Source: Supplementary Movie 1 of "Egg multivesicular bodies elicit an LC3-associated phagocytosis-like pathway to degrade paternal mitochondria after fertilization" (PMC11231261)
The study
The authors follow the sperm's mitochondrion after it enters the Drosophila egg, using live imaging, and test which egg components act on it.

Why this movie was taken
It is the basic description in an unmanipulated egg. A wild-type egg was fertilized by a male whose sperm carry a mitochondria-targeted tdTomato (dj-(MTS)tdTomato, "red-MD"), shown in magenta and labelled MD. MD is the mitochondrial derivative, the single cylindrical mitochondrion that runs along the whole flagellum, about 1.8 mm long. tdTomato was chosen for being bright and resistant to photobleaching. Nothing belonging to the egg is labelled. Single panel, time-lapse confocal microscopy of the anterior region of the egg, anterior at the top; the white dashed line appears to be a drawn egg outline, and the white arrow was added by the authors. The clock (hh.mm.ss) runs from 0:00:00 to 0:41:59; times are after egg laying, and fertilization happened earlier, inside the female. The frame interval is not stated. Scale bar 10 µm.

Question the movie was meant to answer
What happens to the labelled sperm mitochondrion in the early fertilized egg, where along its length, and over what time?

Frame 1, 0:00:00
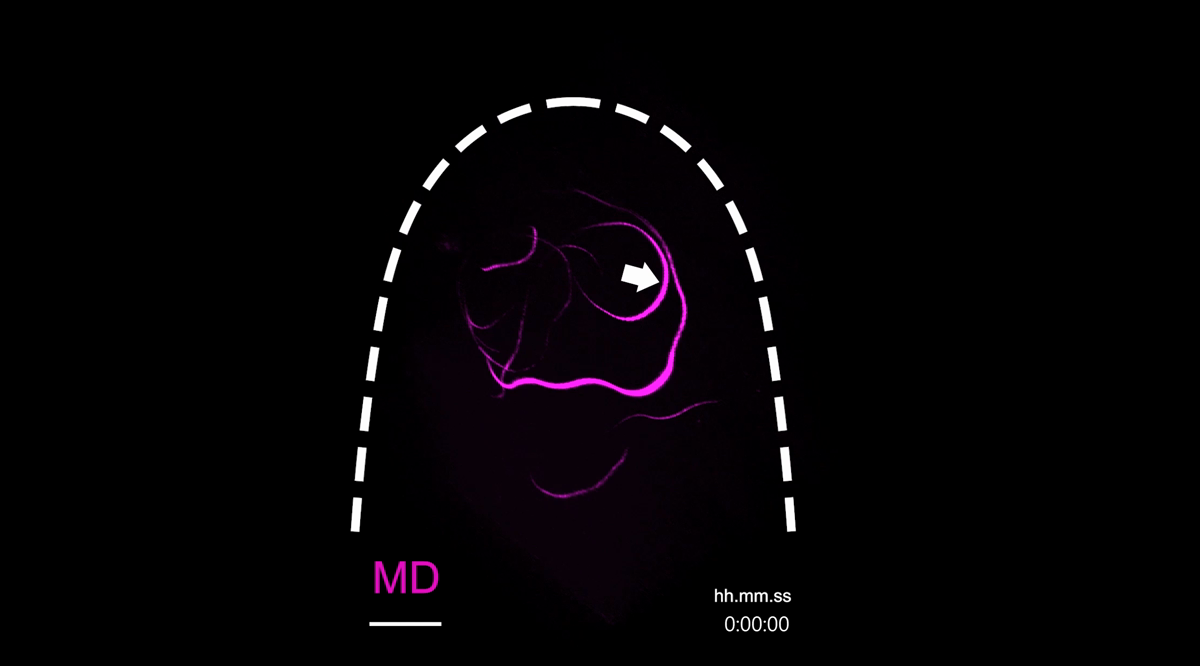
A Drosophila sperm enters the egg whole, tail included, so the egg receives a nucleus, centriole, axoneme and a giant mitochondrion, the mitochondrial derivative (MD), running along the flagellum. Mitochondria are inherited almost entirely from the mother. Earlier work indicates that paternal mitochondrial DNA is largely removed during spermatogenesis, and that in the egg, maternal vesicles of the endocytic and autophagic pathways gather on the flagellum and help destroy the MD. Matrix-targeted tdTomato shows only the MD here, so its continuity and brightness can be followed, but the egg machinery acting on it cannot be seen.

At the start the MD lies folded into loops in the anterior egg, as expected for a roughly 1.8 mm tail confined near its entry site. Its best-resolved stretches, including the loop at the arrow and the long wavy segment posterior to it, are smooth, bright and unbroken, so the MD seems to be largely intact there. The fainter and apparently separate pieces are probably parts of the same tail passing through other depths, since the visible lengths total far less than 1.8 mm; their ends cannot yet be read as breaks. The test is whether continuous stretches later thin, dim or split, and whether this happens everywhere or only at certain sites.

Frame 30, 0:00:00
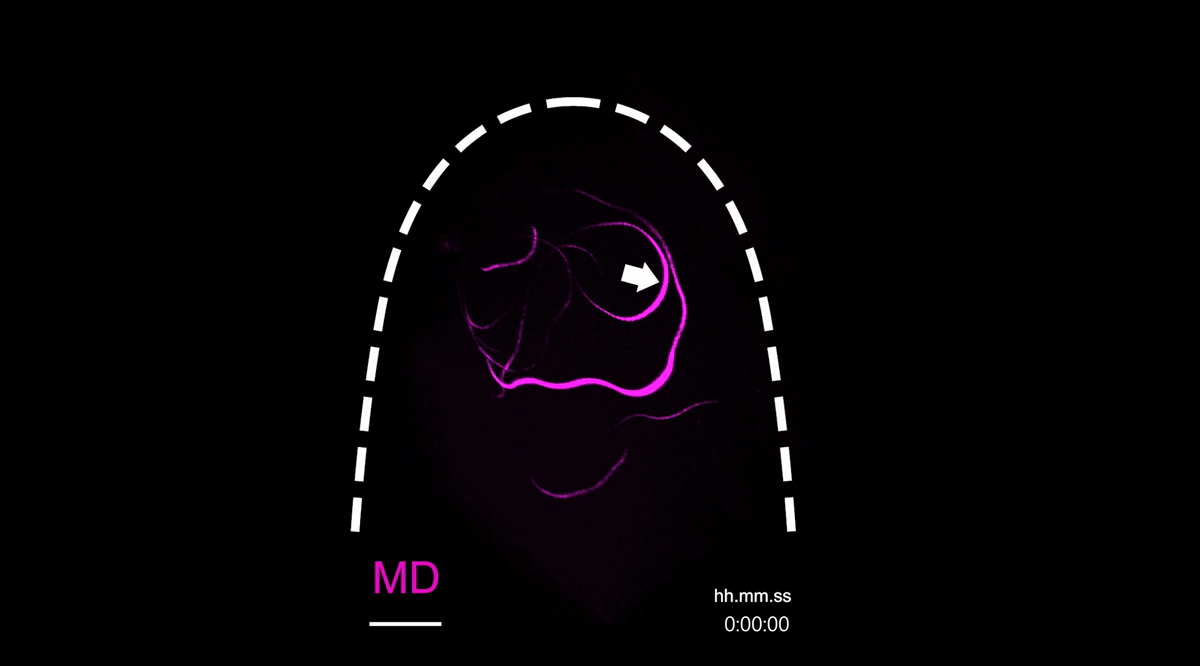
The sperm's MD has not changed, and no biological time has passed: the clock still reads 0:00:00 and every loop and free-looking end keeps its position and brightness, so this is the opening time point held on screen. The stillness therefore cannot be taken as evidence that the MD is stable in egg cytoplasm or resists the egg's degradation machinery.

What it does give is a firm baseline. The loop the authors marked with the arrow and the long wavy stretch posterior to it are continuous, with no gaps or beads along their brightest parts. The arrowed loop tapers smoothly toward both of its ends, which more likely reflects the tail leaving the imaged depth than local loss of matrix tdTomato. A sharp gap appearing later within these stretches would be much stronger evidence of a break than any change in the faint strands.

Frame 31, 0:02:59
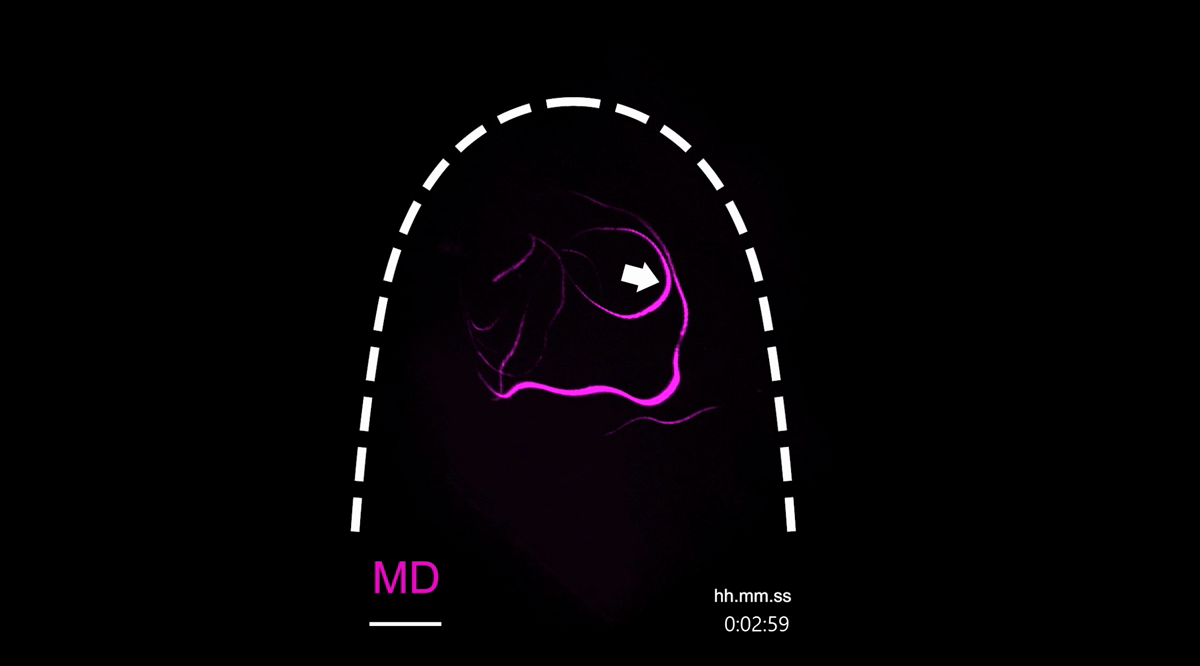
The MD is still mostly continuous after three minutes, but one stretch has weakened. Where the long segment turns anteriorly toward the arrowed loop, the limb was already somewhat narrower. It is now distinctly thin and dim over a short length, with bright MD on both sides. This could be an early local loss of matrix tdTomato or a constriction of the mitochondrion, but a bend out of the imaged depth would look similar. It is not yet a break, because faint signal still bridges it.

The tail is also being carried and reshaped: the long segment has shifted a micron or so posteriorly while the arrowed loop has barely moved, probably through slow flow of egg cytoplasm. Such movement probably explains why the separate posterior arc has almost vanished: a short, very faint trace of it remains near the old line, as expected of a tail sinking out of the imaged depth, although degradation cannot be excluded. The arrowed loop remains unbroken and bright at its centre, so general bleaching or uniform breakdown is not evident.

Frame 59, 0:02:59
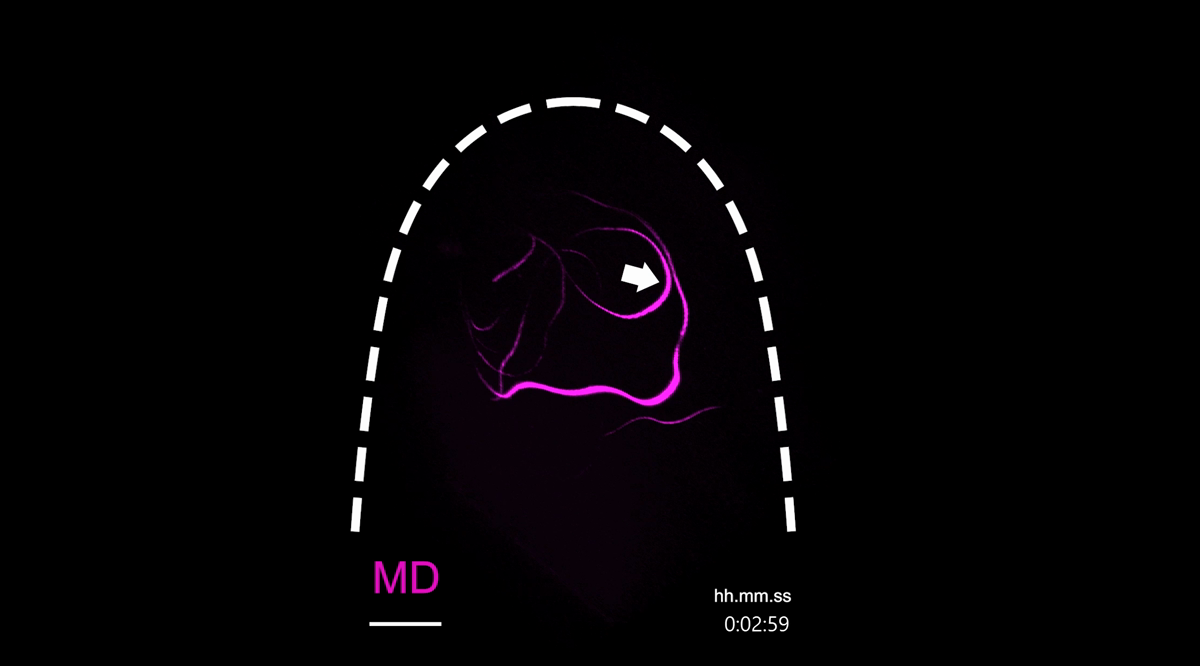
The sperm's MD shows no change, because the clock is still at 0:02:59 and this is the same time point held on screen. The thin, dim stretch in the limb rising from the long segment therefore has neither recovered nor progressed to a break; faint matrix tdTomato still bridges it. This stillness says nothing about how fast the egg acts on the MD.

The held view does show that the weakening is local: the long posterior segment and the centre of the arrowed loop remain bright and continuous. The thin strand just posterior to the long segment fades gradually toward its ends, which fits a tail sloping out of the imaged depth better than a cut end. If the dim stretch is a real lesion, it should next widen or open into a gap with distinct ends; if it is only a bend in depth, its signal should return as the cytoplasm moves the tail.

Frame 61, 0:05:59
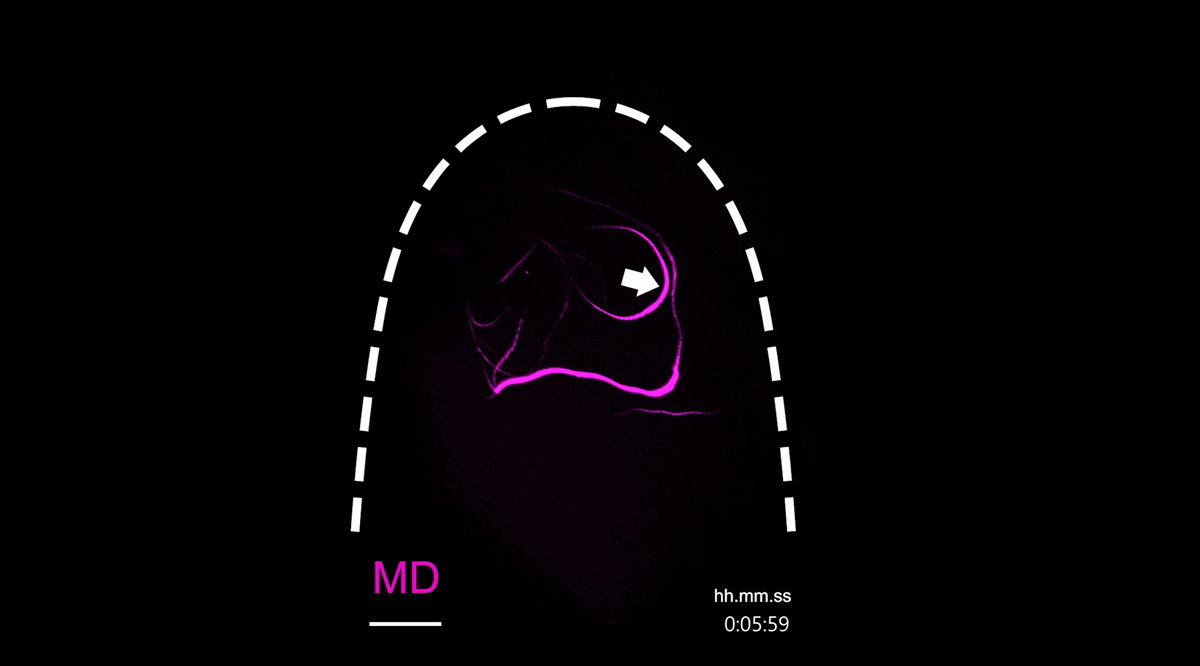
The sperm's MD has now dimmed along most of the limb rising from the long posterior segment, no longer just over one short stretch. The bright portion anterior to the earlier weak spot has become thin and faint as well, yet the strand still runs unbroken past the arrowed loop. Neither a gap nor a recovery followed, so the weakening looks less like a single pinch point than the earlier notes suggested. The sharp step from thick to thin MD just above the turn is hard to explain by a smoothly sloping tail alone. It may mark local loss of matrix tdTomato or thinning of the mitochondrion, but the limb also moved, so a change in depth remains possible.

The long segment has shifted anteriorly and its waves have partly flattened, probably as flowing cytoplasm reshaped the flexible tail. It and the centre of the arrowed loop remain thick and bright, which argues against uniform bleaching or breakdown along the whole MD.

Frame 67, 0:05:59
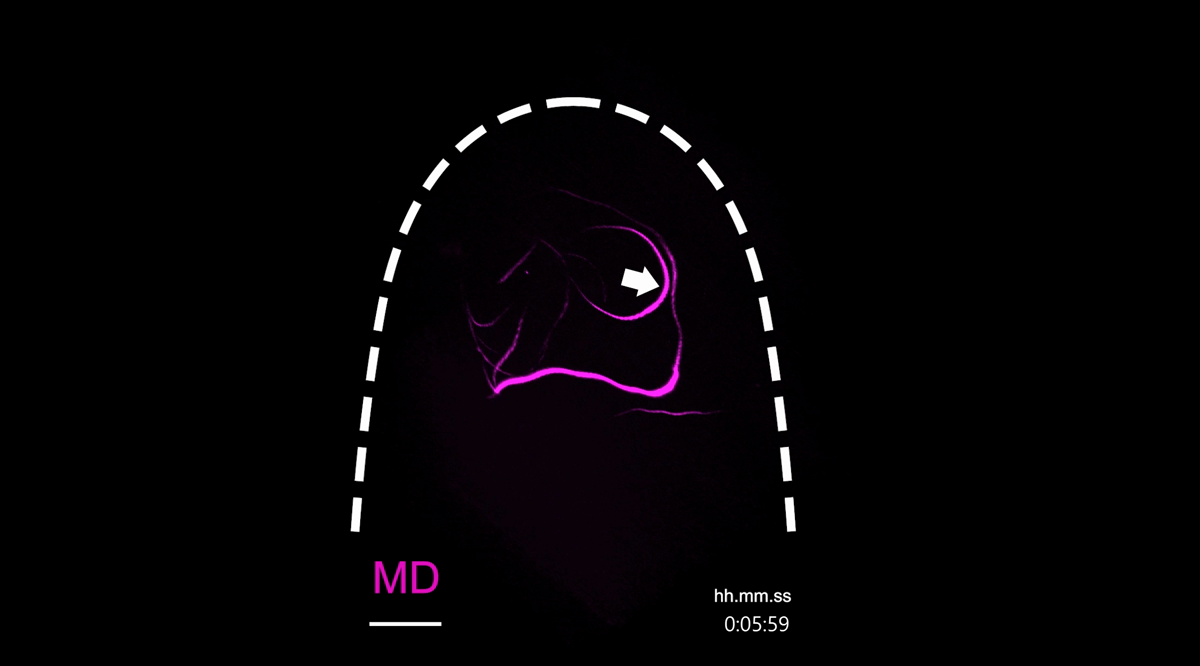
The sperm's MD has not changed, because the clock still reads 0:05:59 and this is the same time point held on screen. The dimmed limb has therefore neither broken nor recovered, and the hold says nothing about how fast the egg acts on it.

The held view does show that the long posterior segment drops abruptly from thick, bright MD to thin strands at both ends: at the turn into the limb, and at the opposite end, where several faint strands converge. The arrowed loop instead fades gradually toward its ends, as a tail sloping out of the imaged depth would. The abrupt steps could be borders between MD that has kept its matrix tdTomato and MD that is losing it, but a sharp bend in depth could produce the same picture. If they are true borders, they should move along with the tail and the bright segment should shorten from them; if they are bends, brightness should return as the tail shifts.

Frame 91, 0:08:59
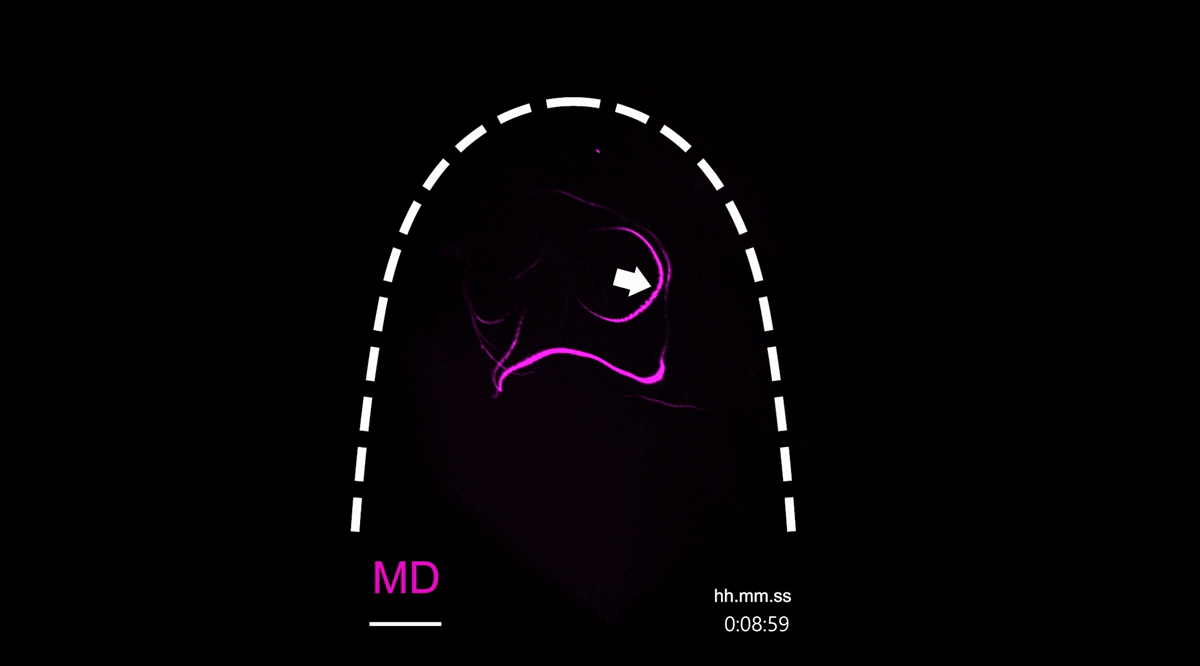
The sperm's MD now changes in both bright stretches, but in different ways. Near the arrow, the posterior part of the loop has turned from a smooth cylinder into a closely beaded strand, with almost no loss of signal per length. The beads are still joined, so this is not yet a break. It is probably an early step toward fragmentation, with the mitochondrion constricting or bulging at many closely spaced points, perhaps where egg vesicles contact it. Jitter during scanning could also roughen an edge, but the long posterior segment stays smooth in the same frame, which favours a local change.

That long segment has instead thinned. Over the roughly 8 µm nearest the sharp turn, its signal per length has fallen by about a quarter while its outline stays even; the half toward the far end is little changed. Its centre is at the top of the display range, so a loss of matrix tdTomato shows mainly as narrowing. A shift in depth could contribute. The limb between the two stretches has dimmed further without recovering, and several faint inner strands have nearly vanished; loss of matrix tdTomato and drift in depth both remain possible. The bright segment has not clearly shortened from the turn.

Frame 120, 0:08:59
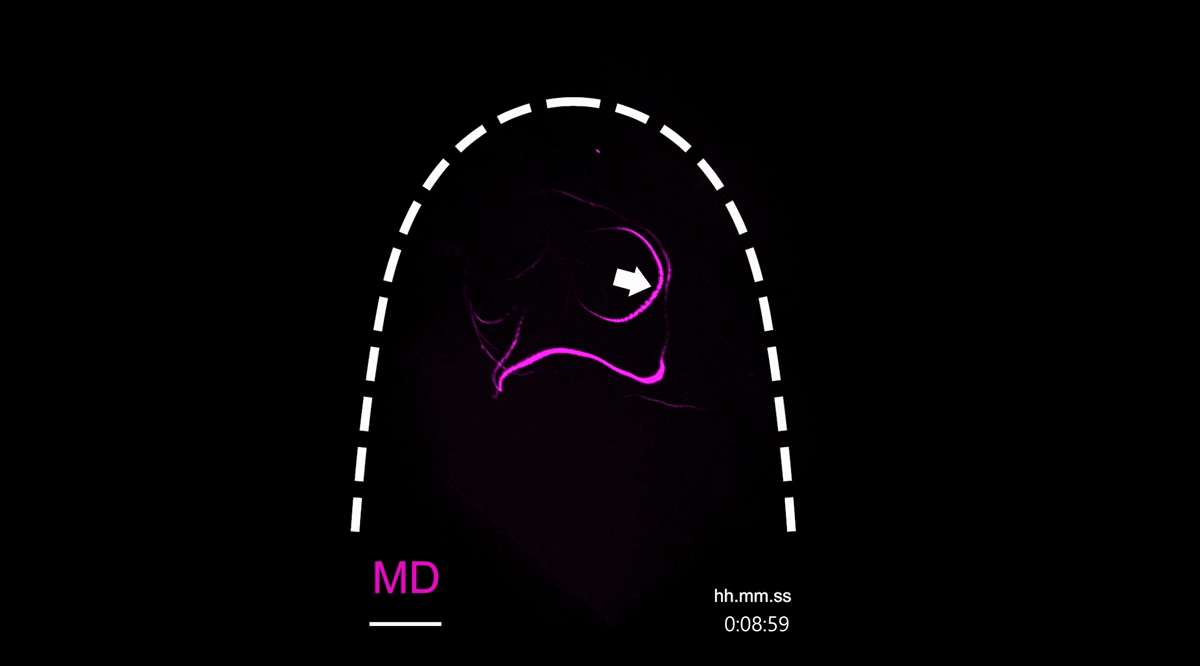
The sperm's MD has not changed. The clock still reads 0:08:59 and this is the same time point held on screen, so the beaded stretch by the arrow has neither separated nor smoothed out, and the hold tells us nothing about how fast beading advances.

The held view does show that the beading is regional even within one loop. The part posterior to the arrow is scalloped, with bulges roughly a micron or less apart, while the part anterior to it is much smoother. Matrix tdTomato remains bright through the beads, so the mitochondrion there is probably changing shape before it loses much of its content. That differs from the limb, which is dim but shows no clear beading, so dimming and beading may not be one process. If beading precedes fragmentation, gaps should next open between the bulges. If it is only scanning jitter, the smooth outline should return.

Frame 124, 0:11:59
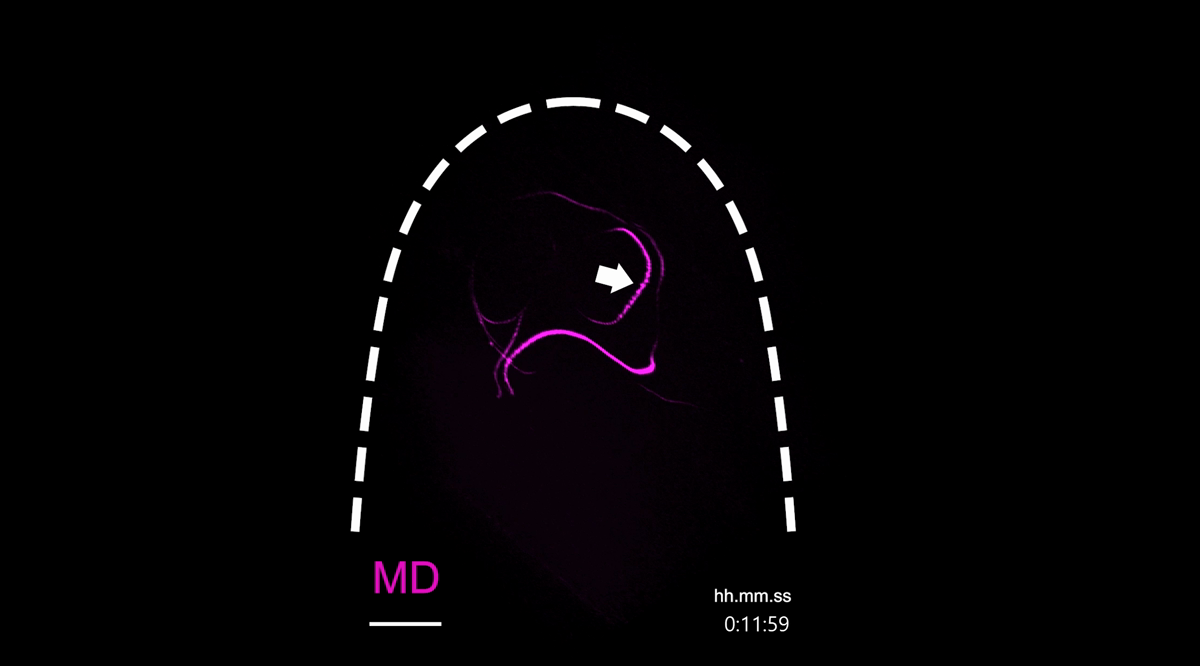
The MD near the arrow is moving from beading toward fragmentation. Its scallops have become knots of matrix tdTomato separated by thinner, dimmer necks, and the beading now reaches slightly anterior to the arrow. The necks still carry well over half the signal of the knots, so complete breaks cannot be called. Persistence and deepening of the beads in a reshaped loop make scanning jitter unlikely. Repeated constriction or local matrix loss remains the best reading, perhaps driven by unlabelled egg vesicles.

A second site is emerging at the end of the long segment away from the sharp turn, where the smooth cylinder becomes granular and continues as a thin, beaded strand. This corrects the earlier impression of an abrupt end there: the MD narrows and continues. Most of the long segment stays smooth, though it has bowed anteriorly, but it is still thinning: near the turn its signal per length is down by about 40% since 0:05:59, and the far half has now begun to lose signal too. So one stretch beads while still full, and its neighbour loses matrix tdTomato while still smooth. The dim limb by the arrowed loop has not recovered, but depth could still contribute.

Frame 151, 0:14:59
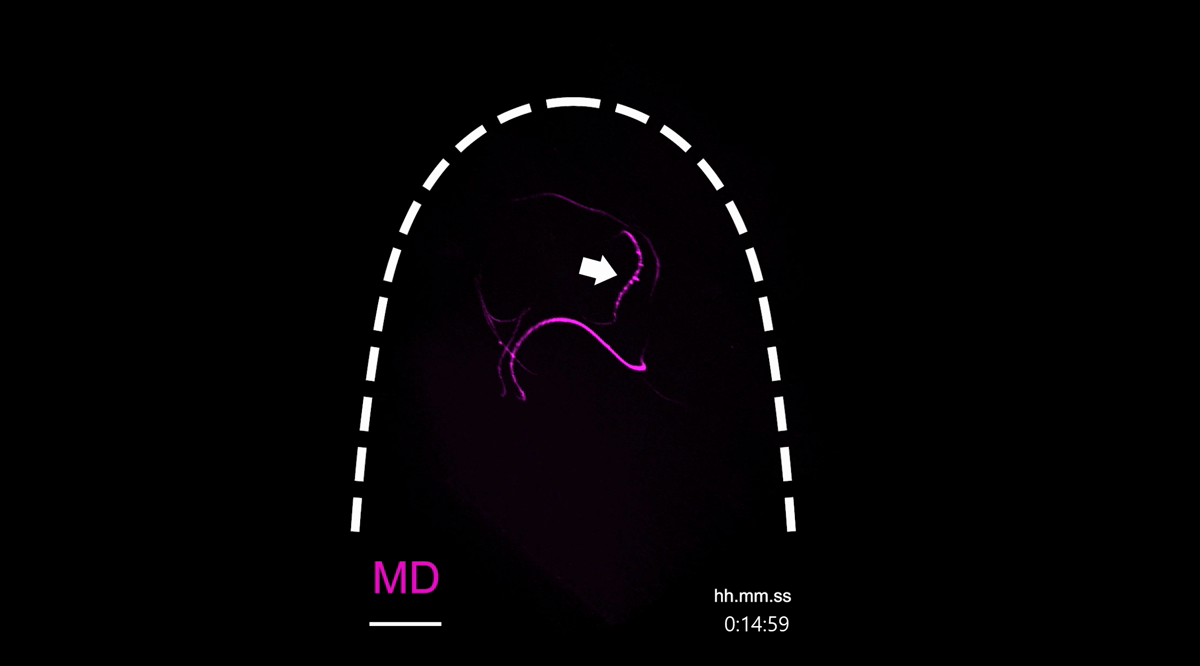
The MD by the arrow now puts out small buds as beading takes over almost the whole loop. Beside the arrow and about 2 µm anterior to it, knots of matrix tdTomato bulge sideways from the strand, both toward the nearby egg side; the arrowed one reaches roughly half a micron beyond the line of the tail. Simple pinching along the tail would leave knots in line, so MD material is probably being drawn or squeezed out to the side, perhaps into egg vesicles, which are unlabelled.

The previously smooth anterior part is now beaded too, and the strand between knots has become thin and dim, though signal still joins them. The loop's matrix tdTomato has fallen by about a third per length in three minutes after holding nearly steady while the first beads formed, so here the change of shape came first and loss of content followed.

In the long segment, the granular zone has advanced from the far end toward the crest, and that far half has dimmed strongly. The half toward the turn is smooth and, after its earlier thinning, steady. Breakdown therefore differs from stretch to stretch. The dim limb now disappears for a stretch between the sharp turn and the arrowed loop; matrix loss or a shift in depth could explain that gap.

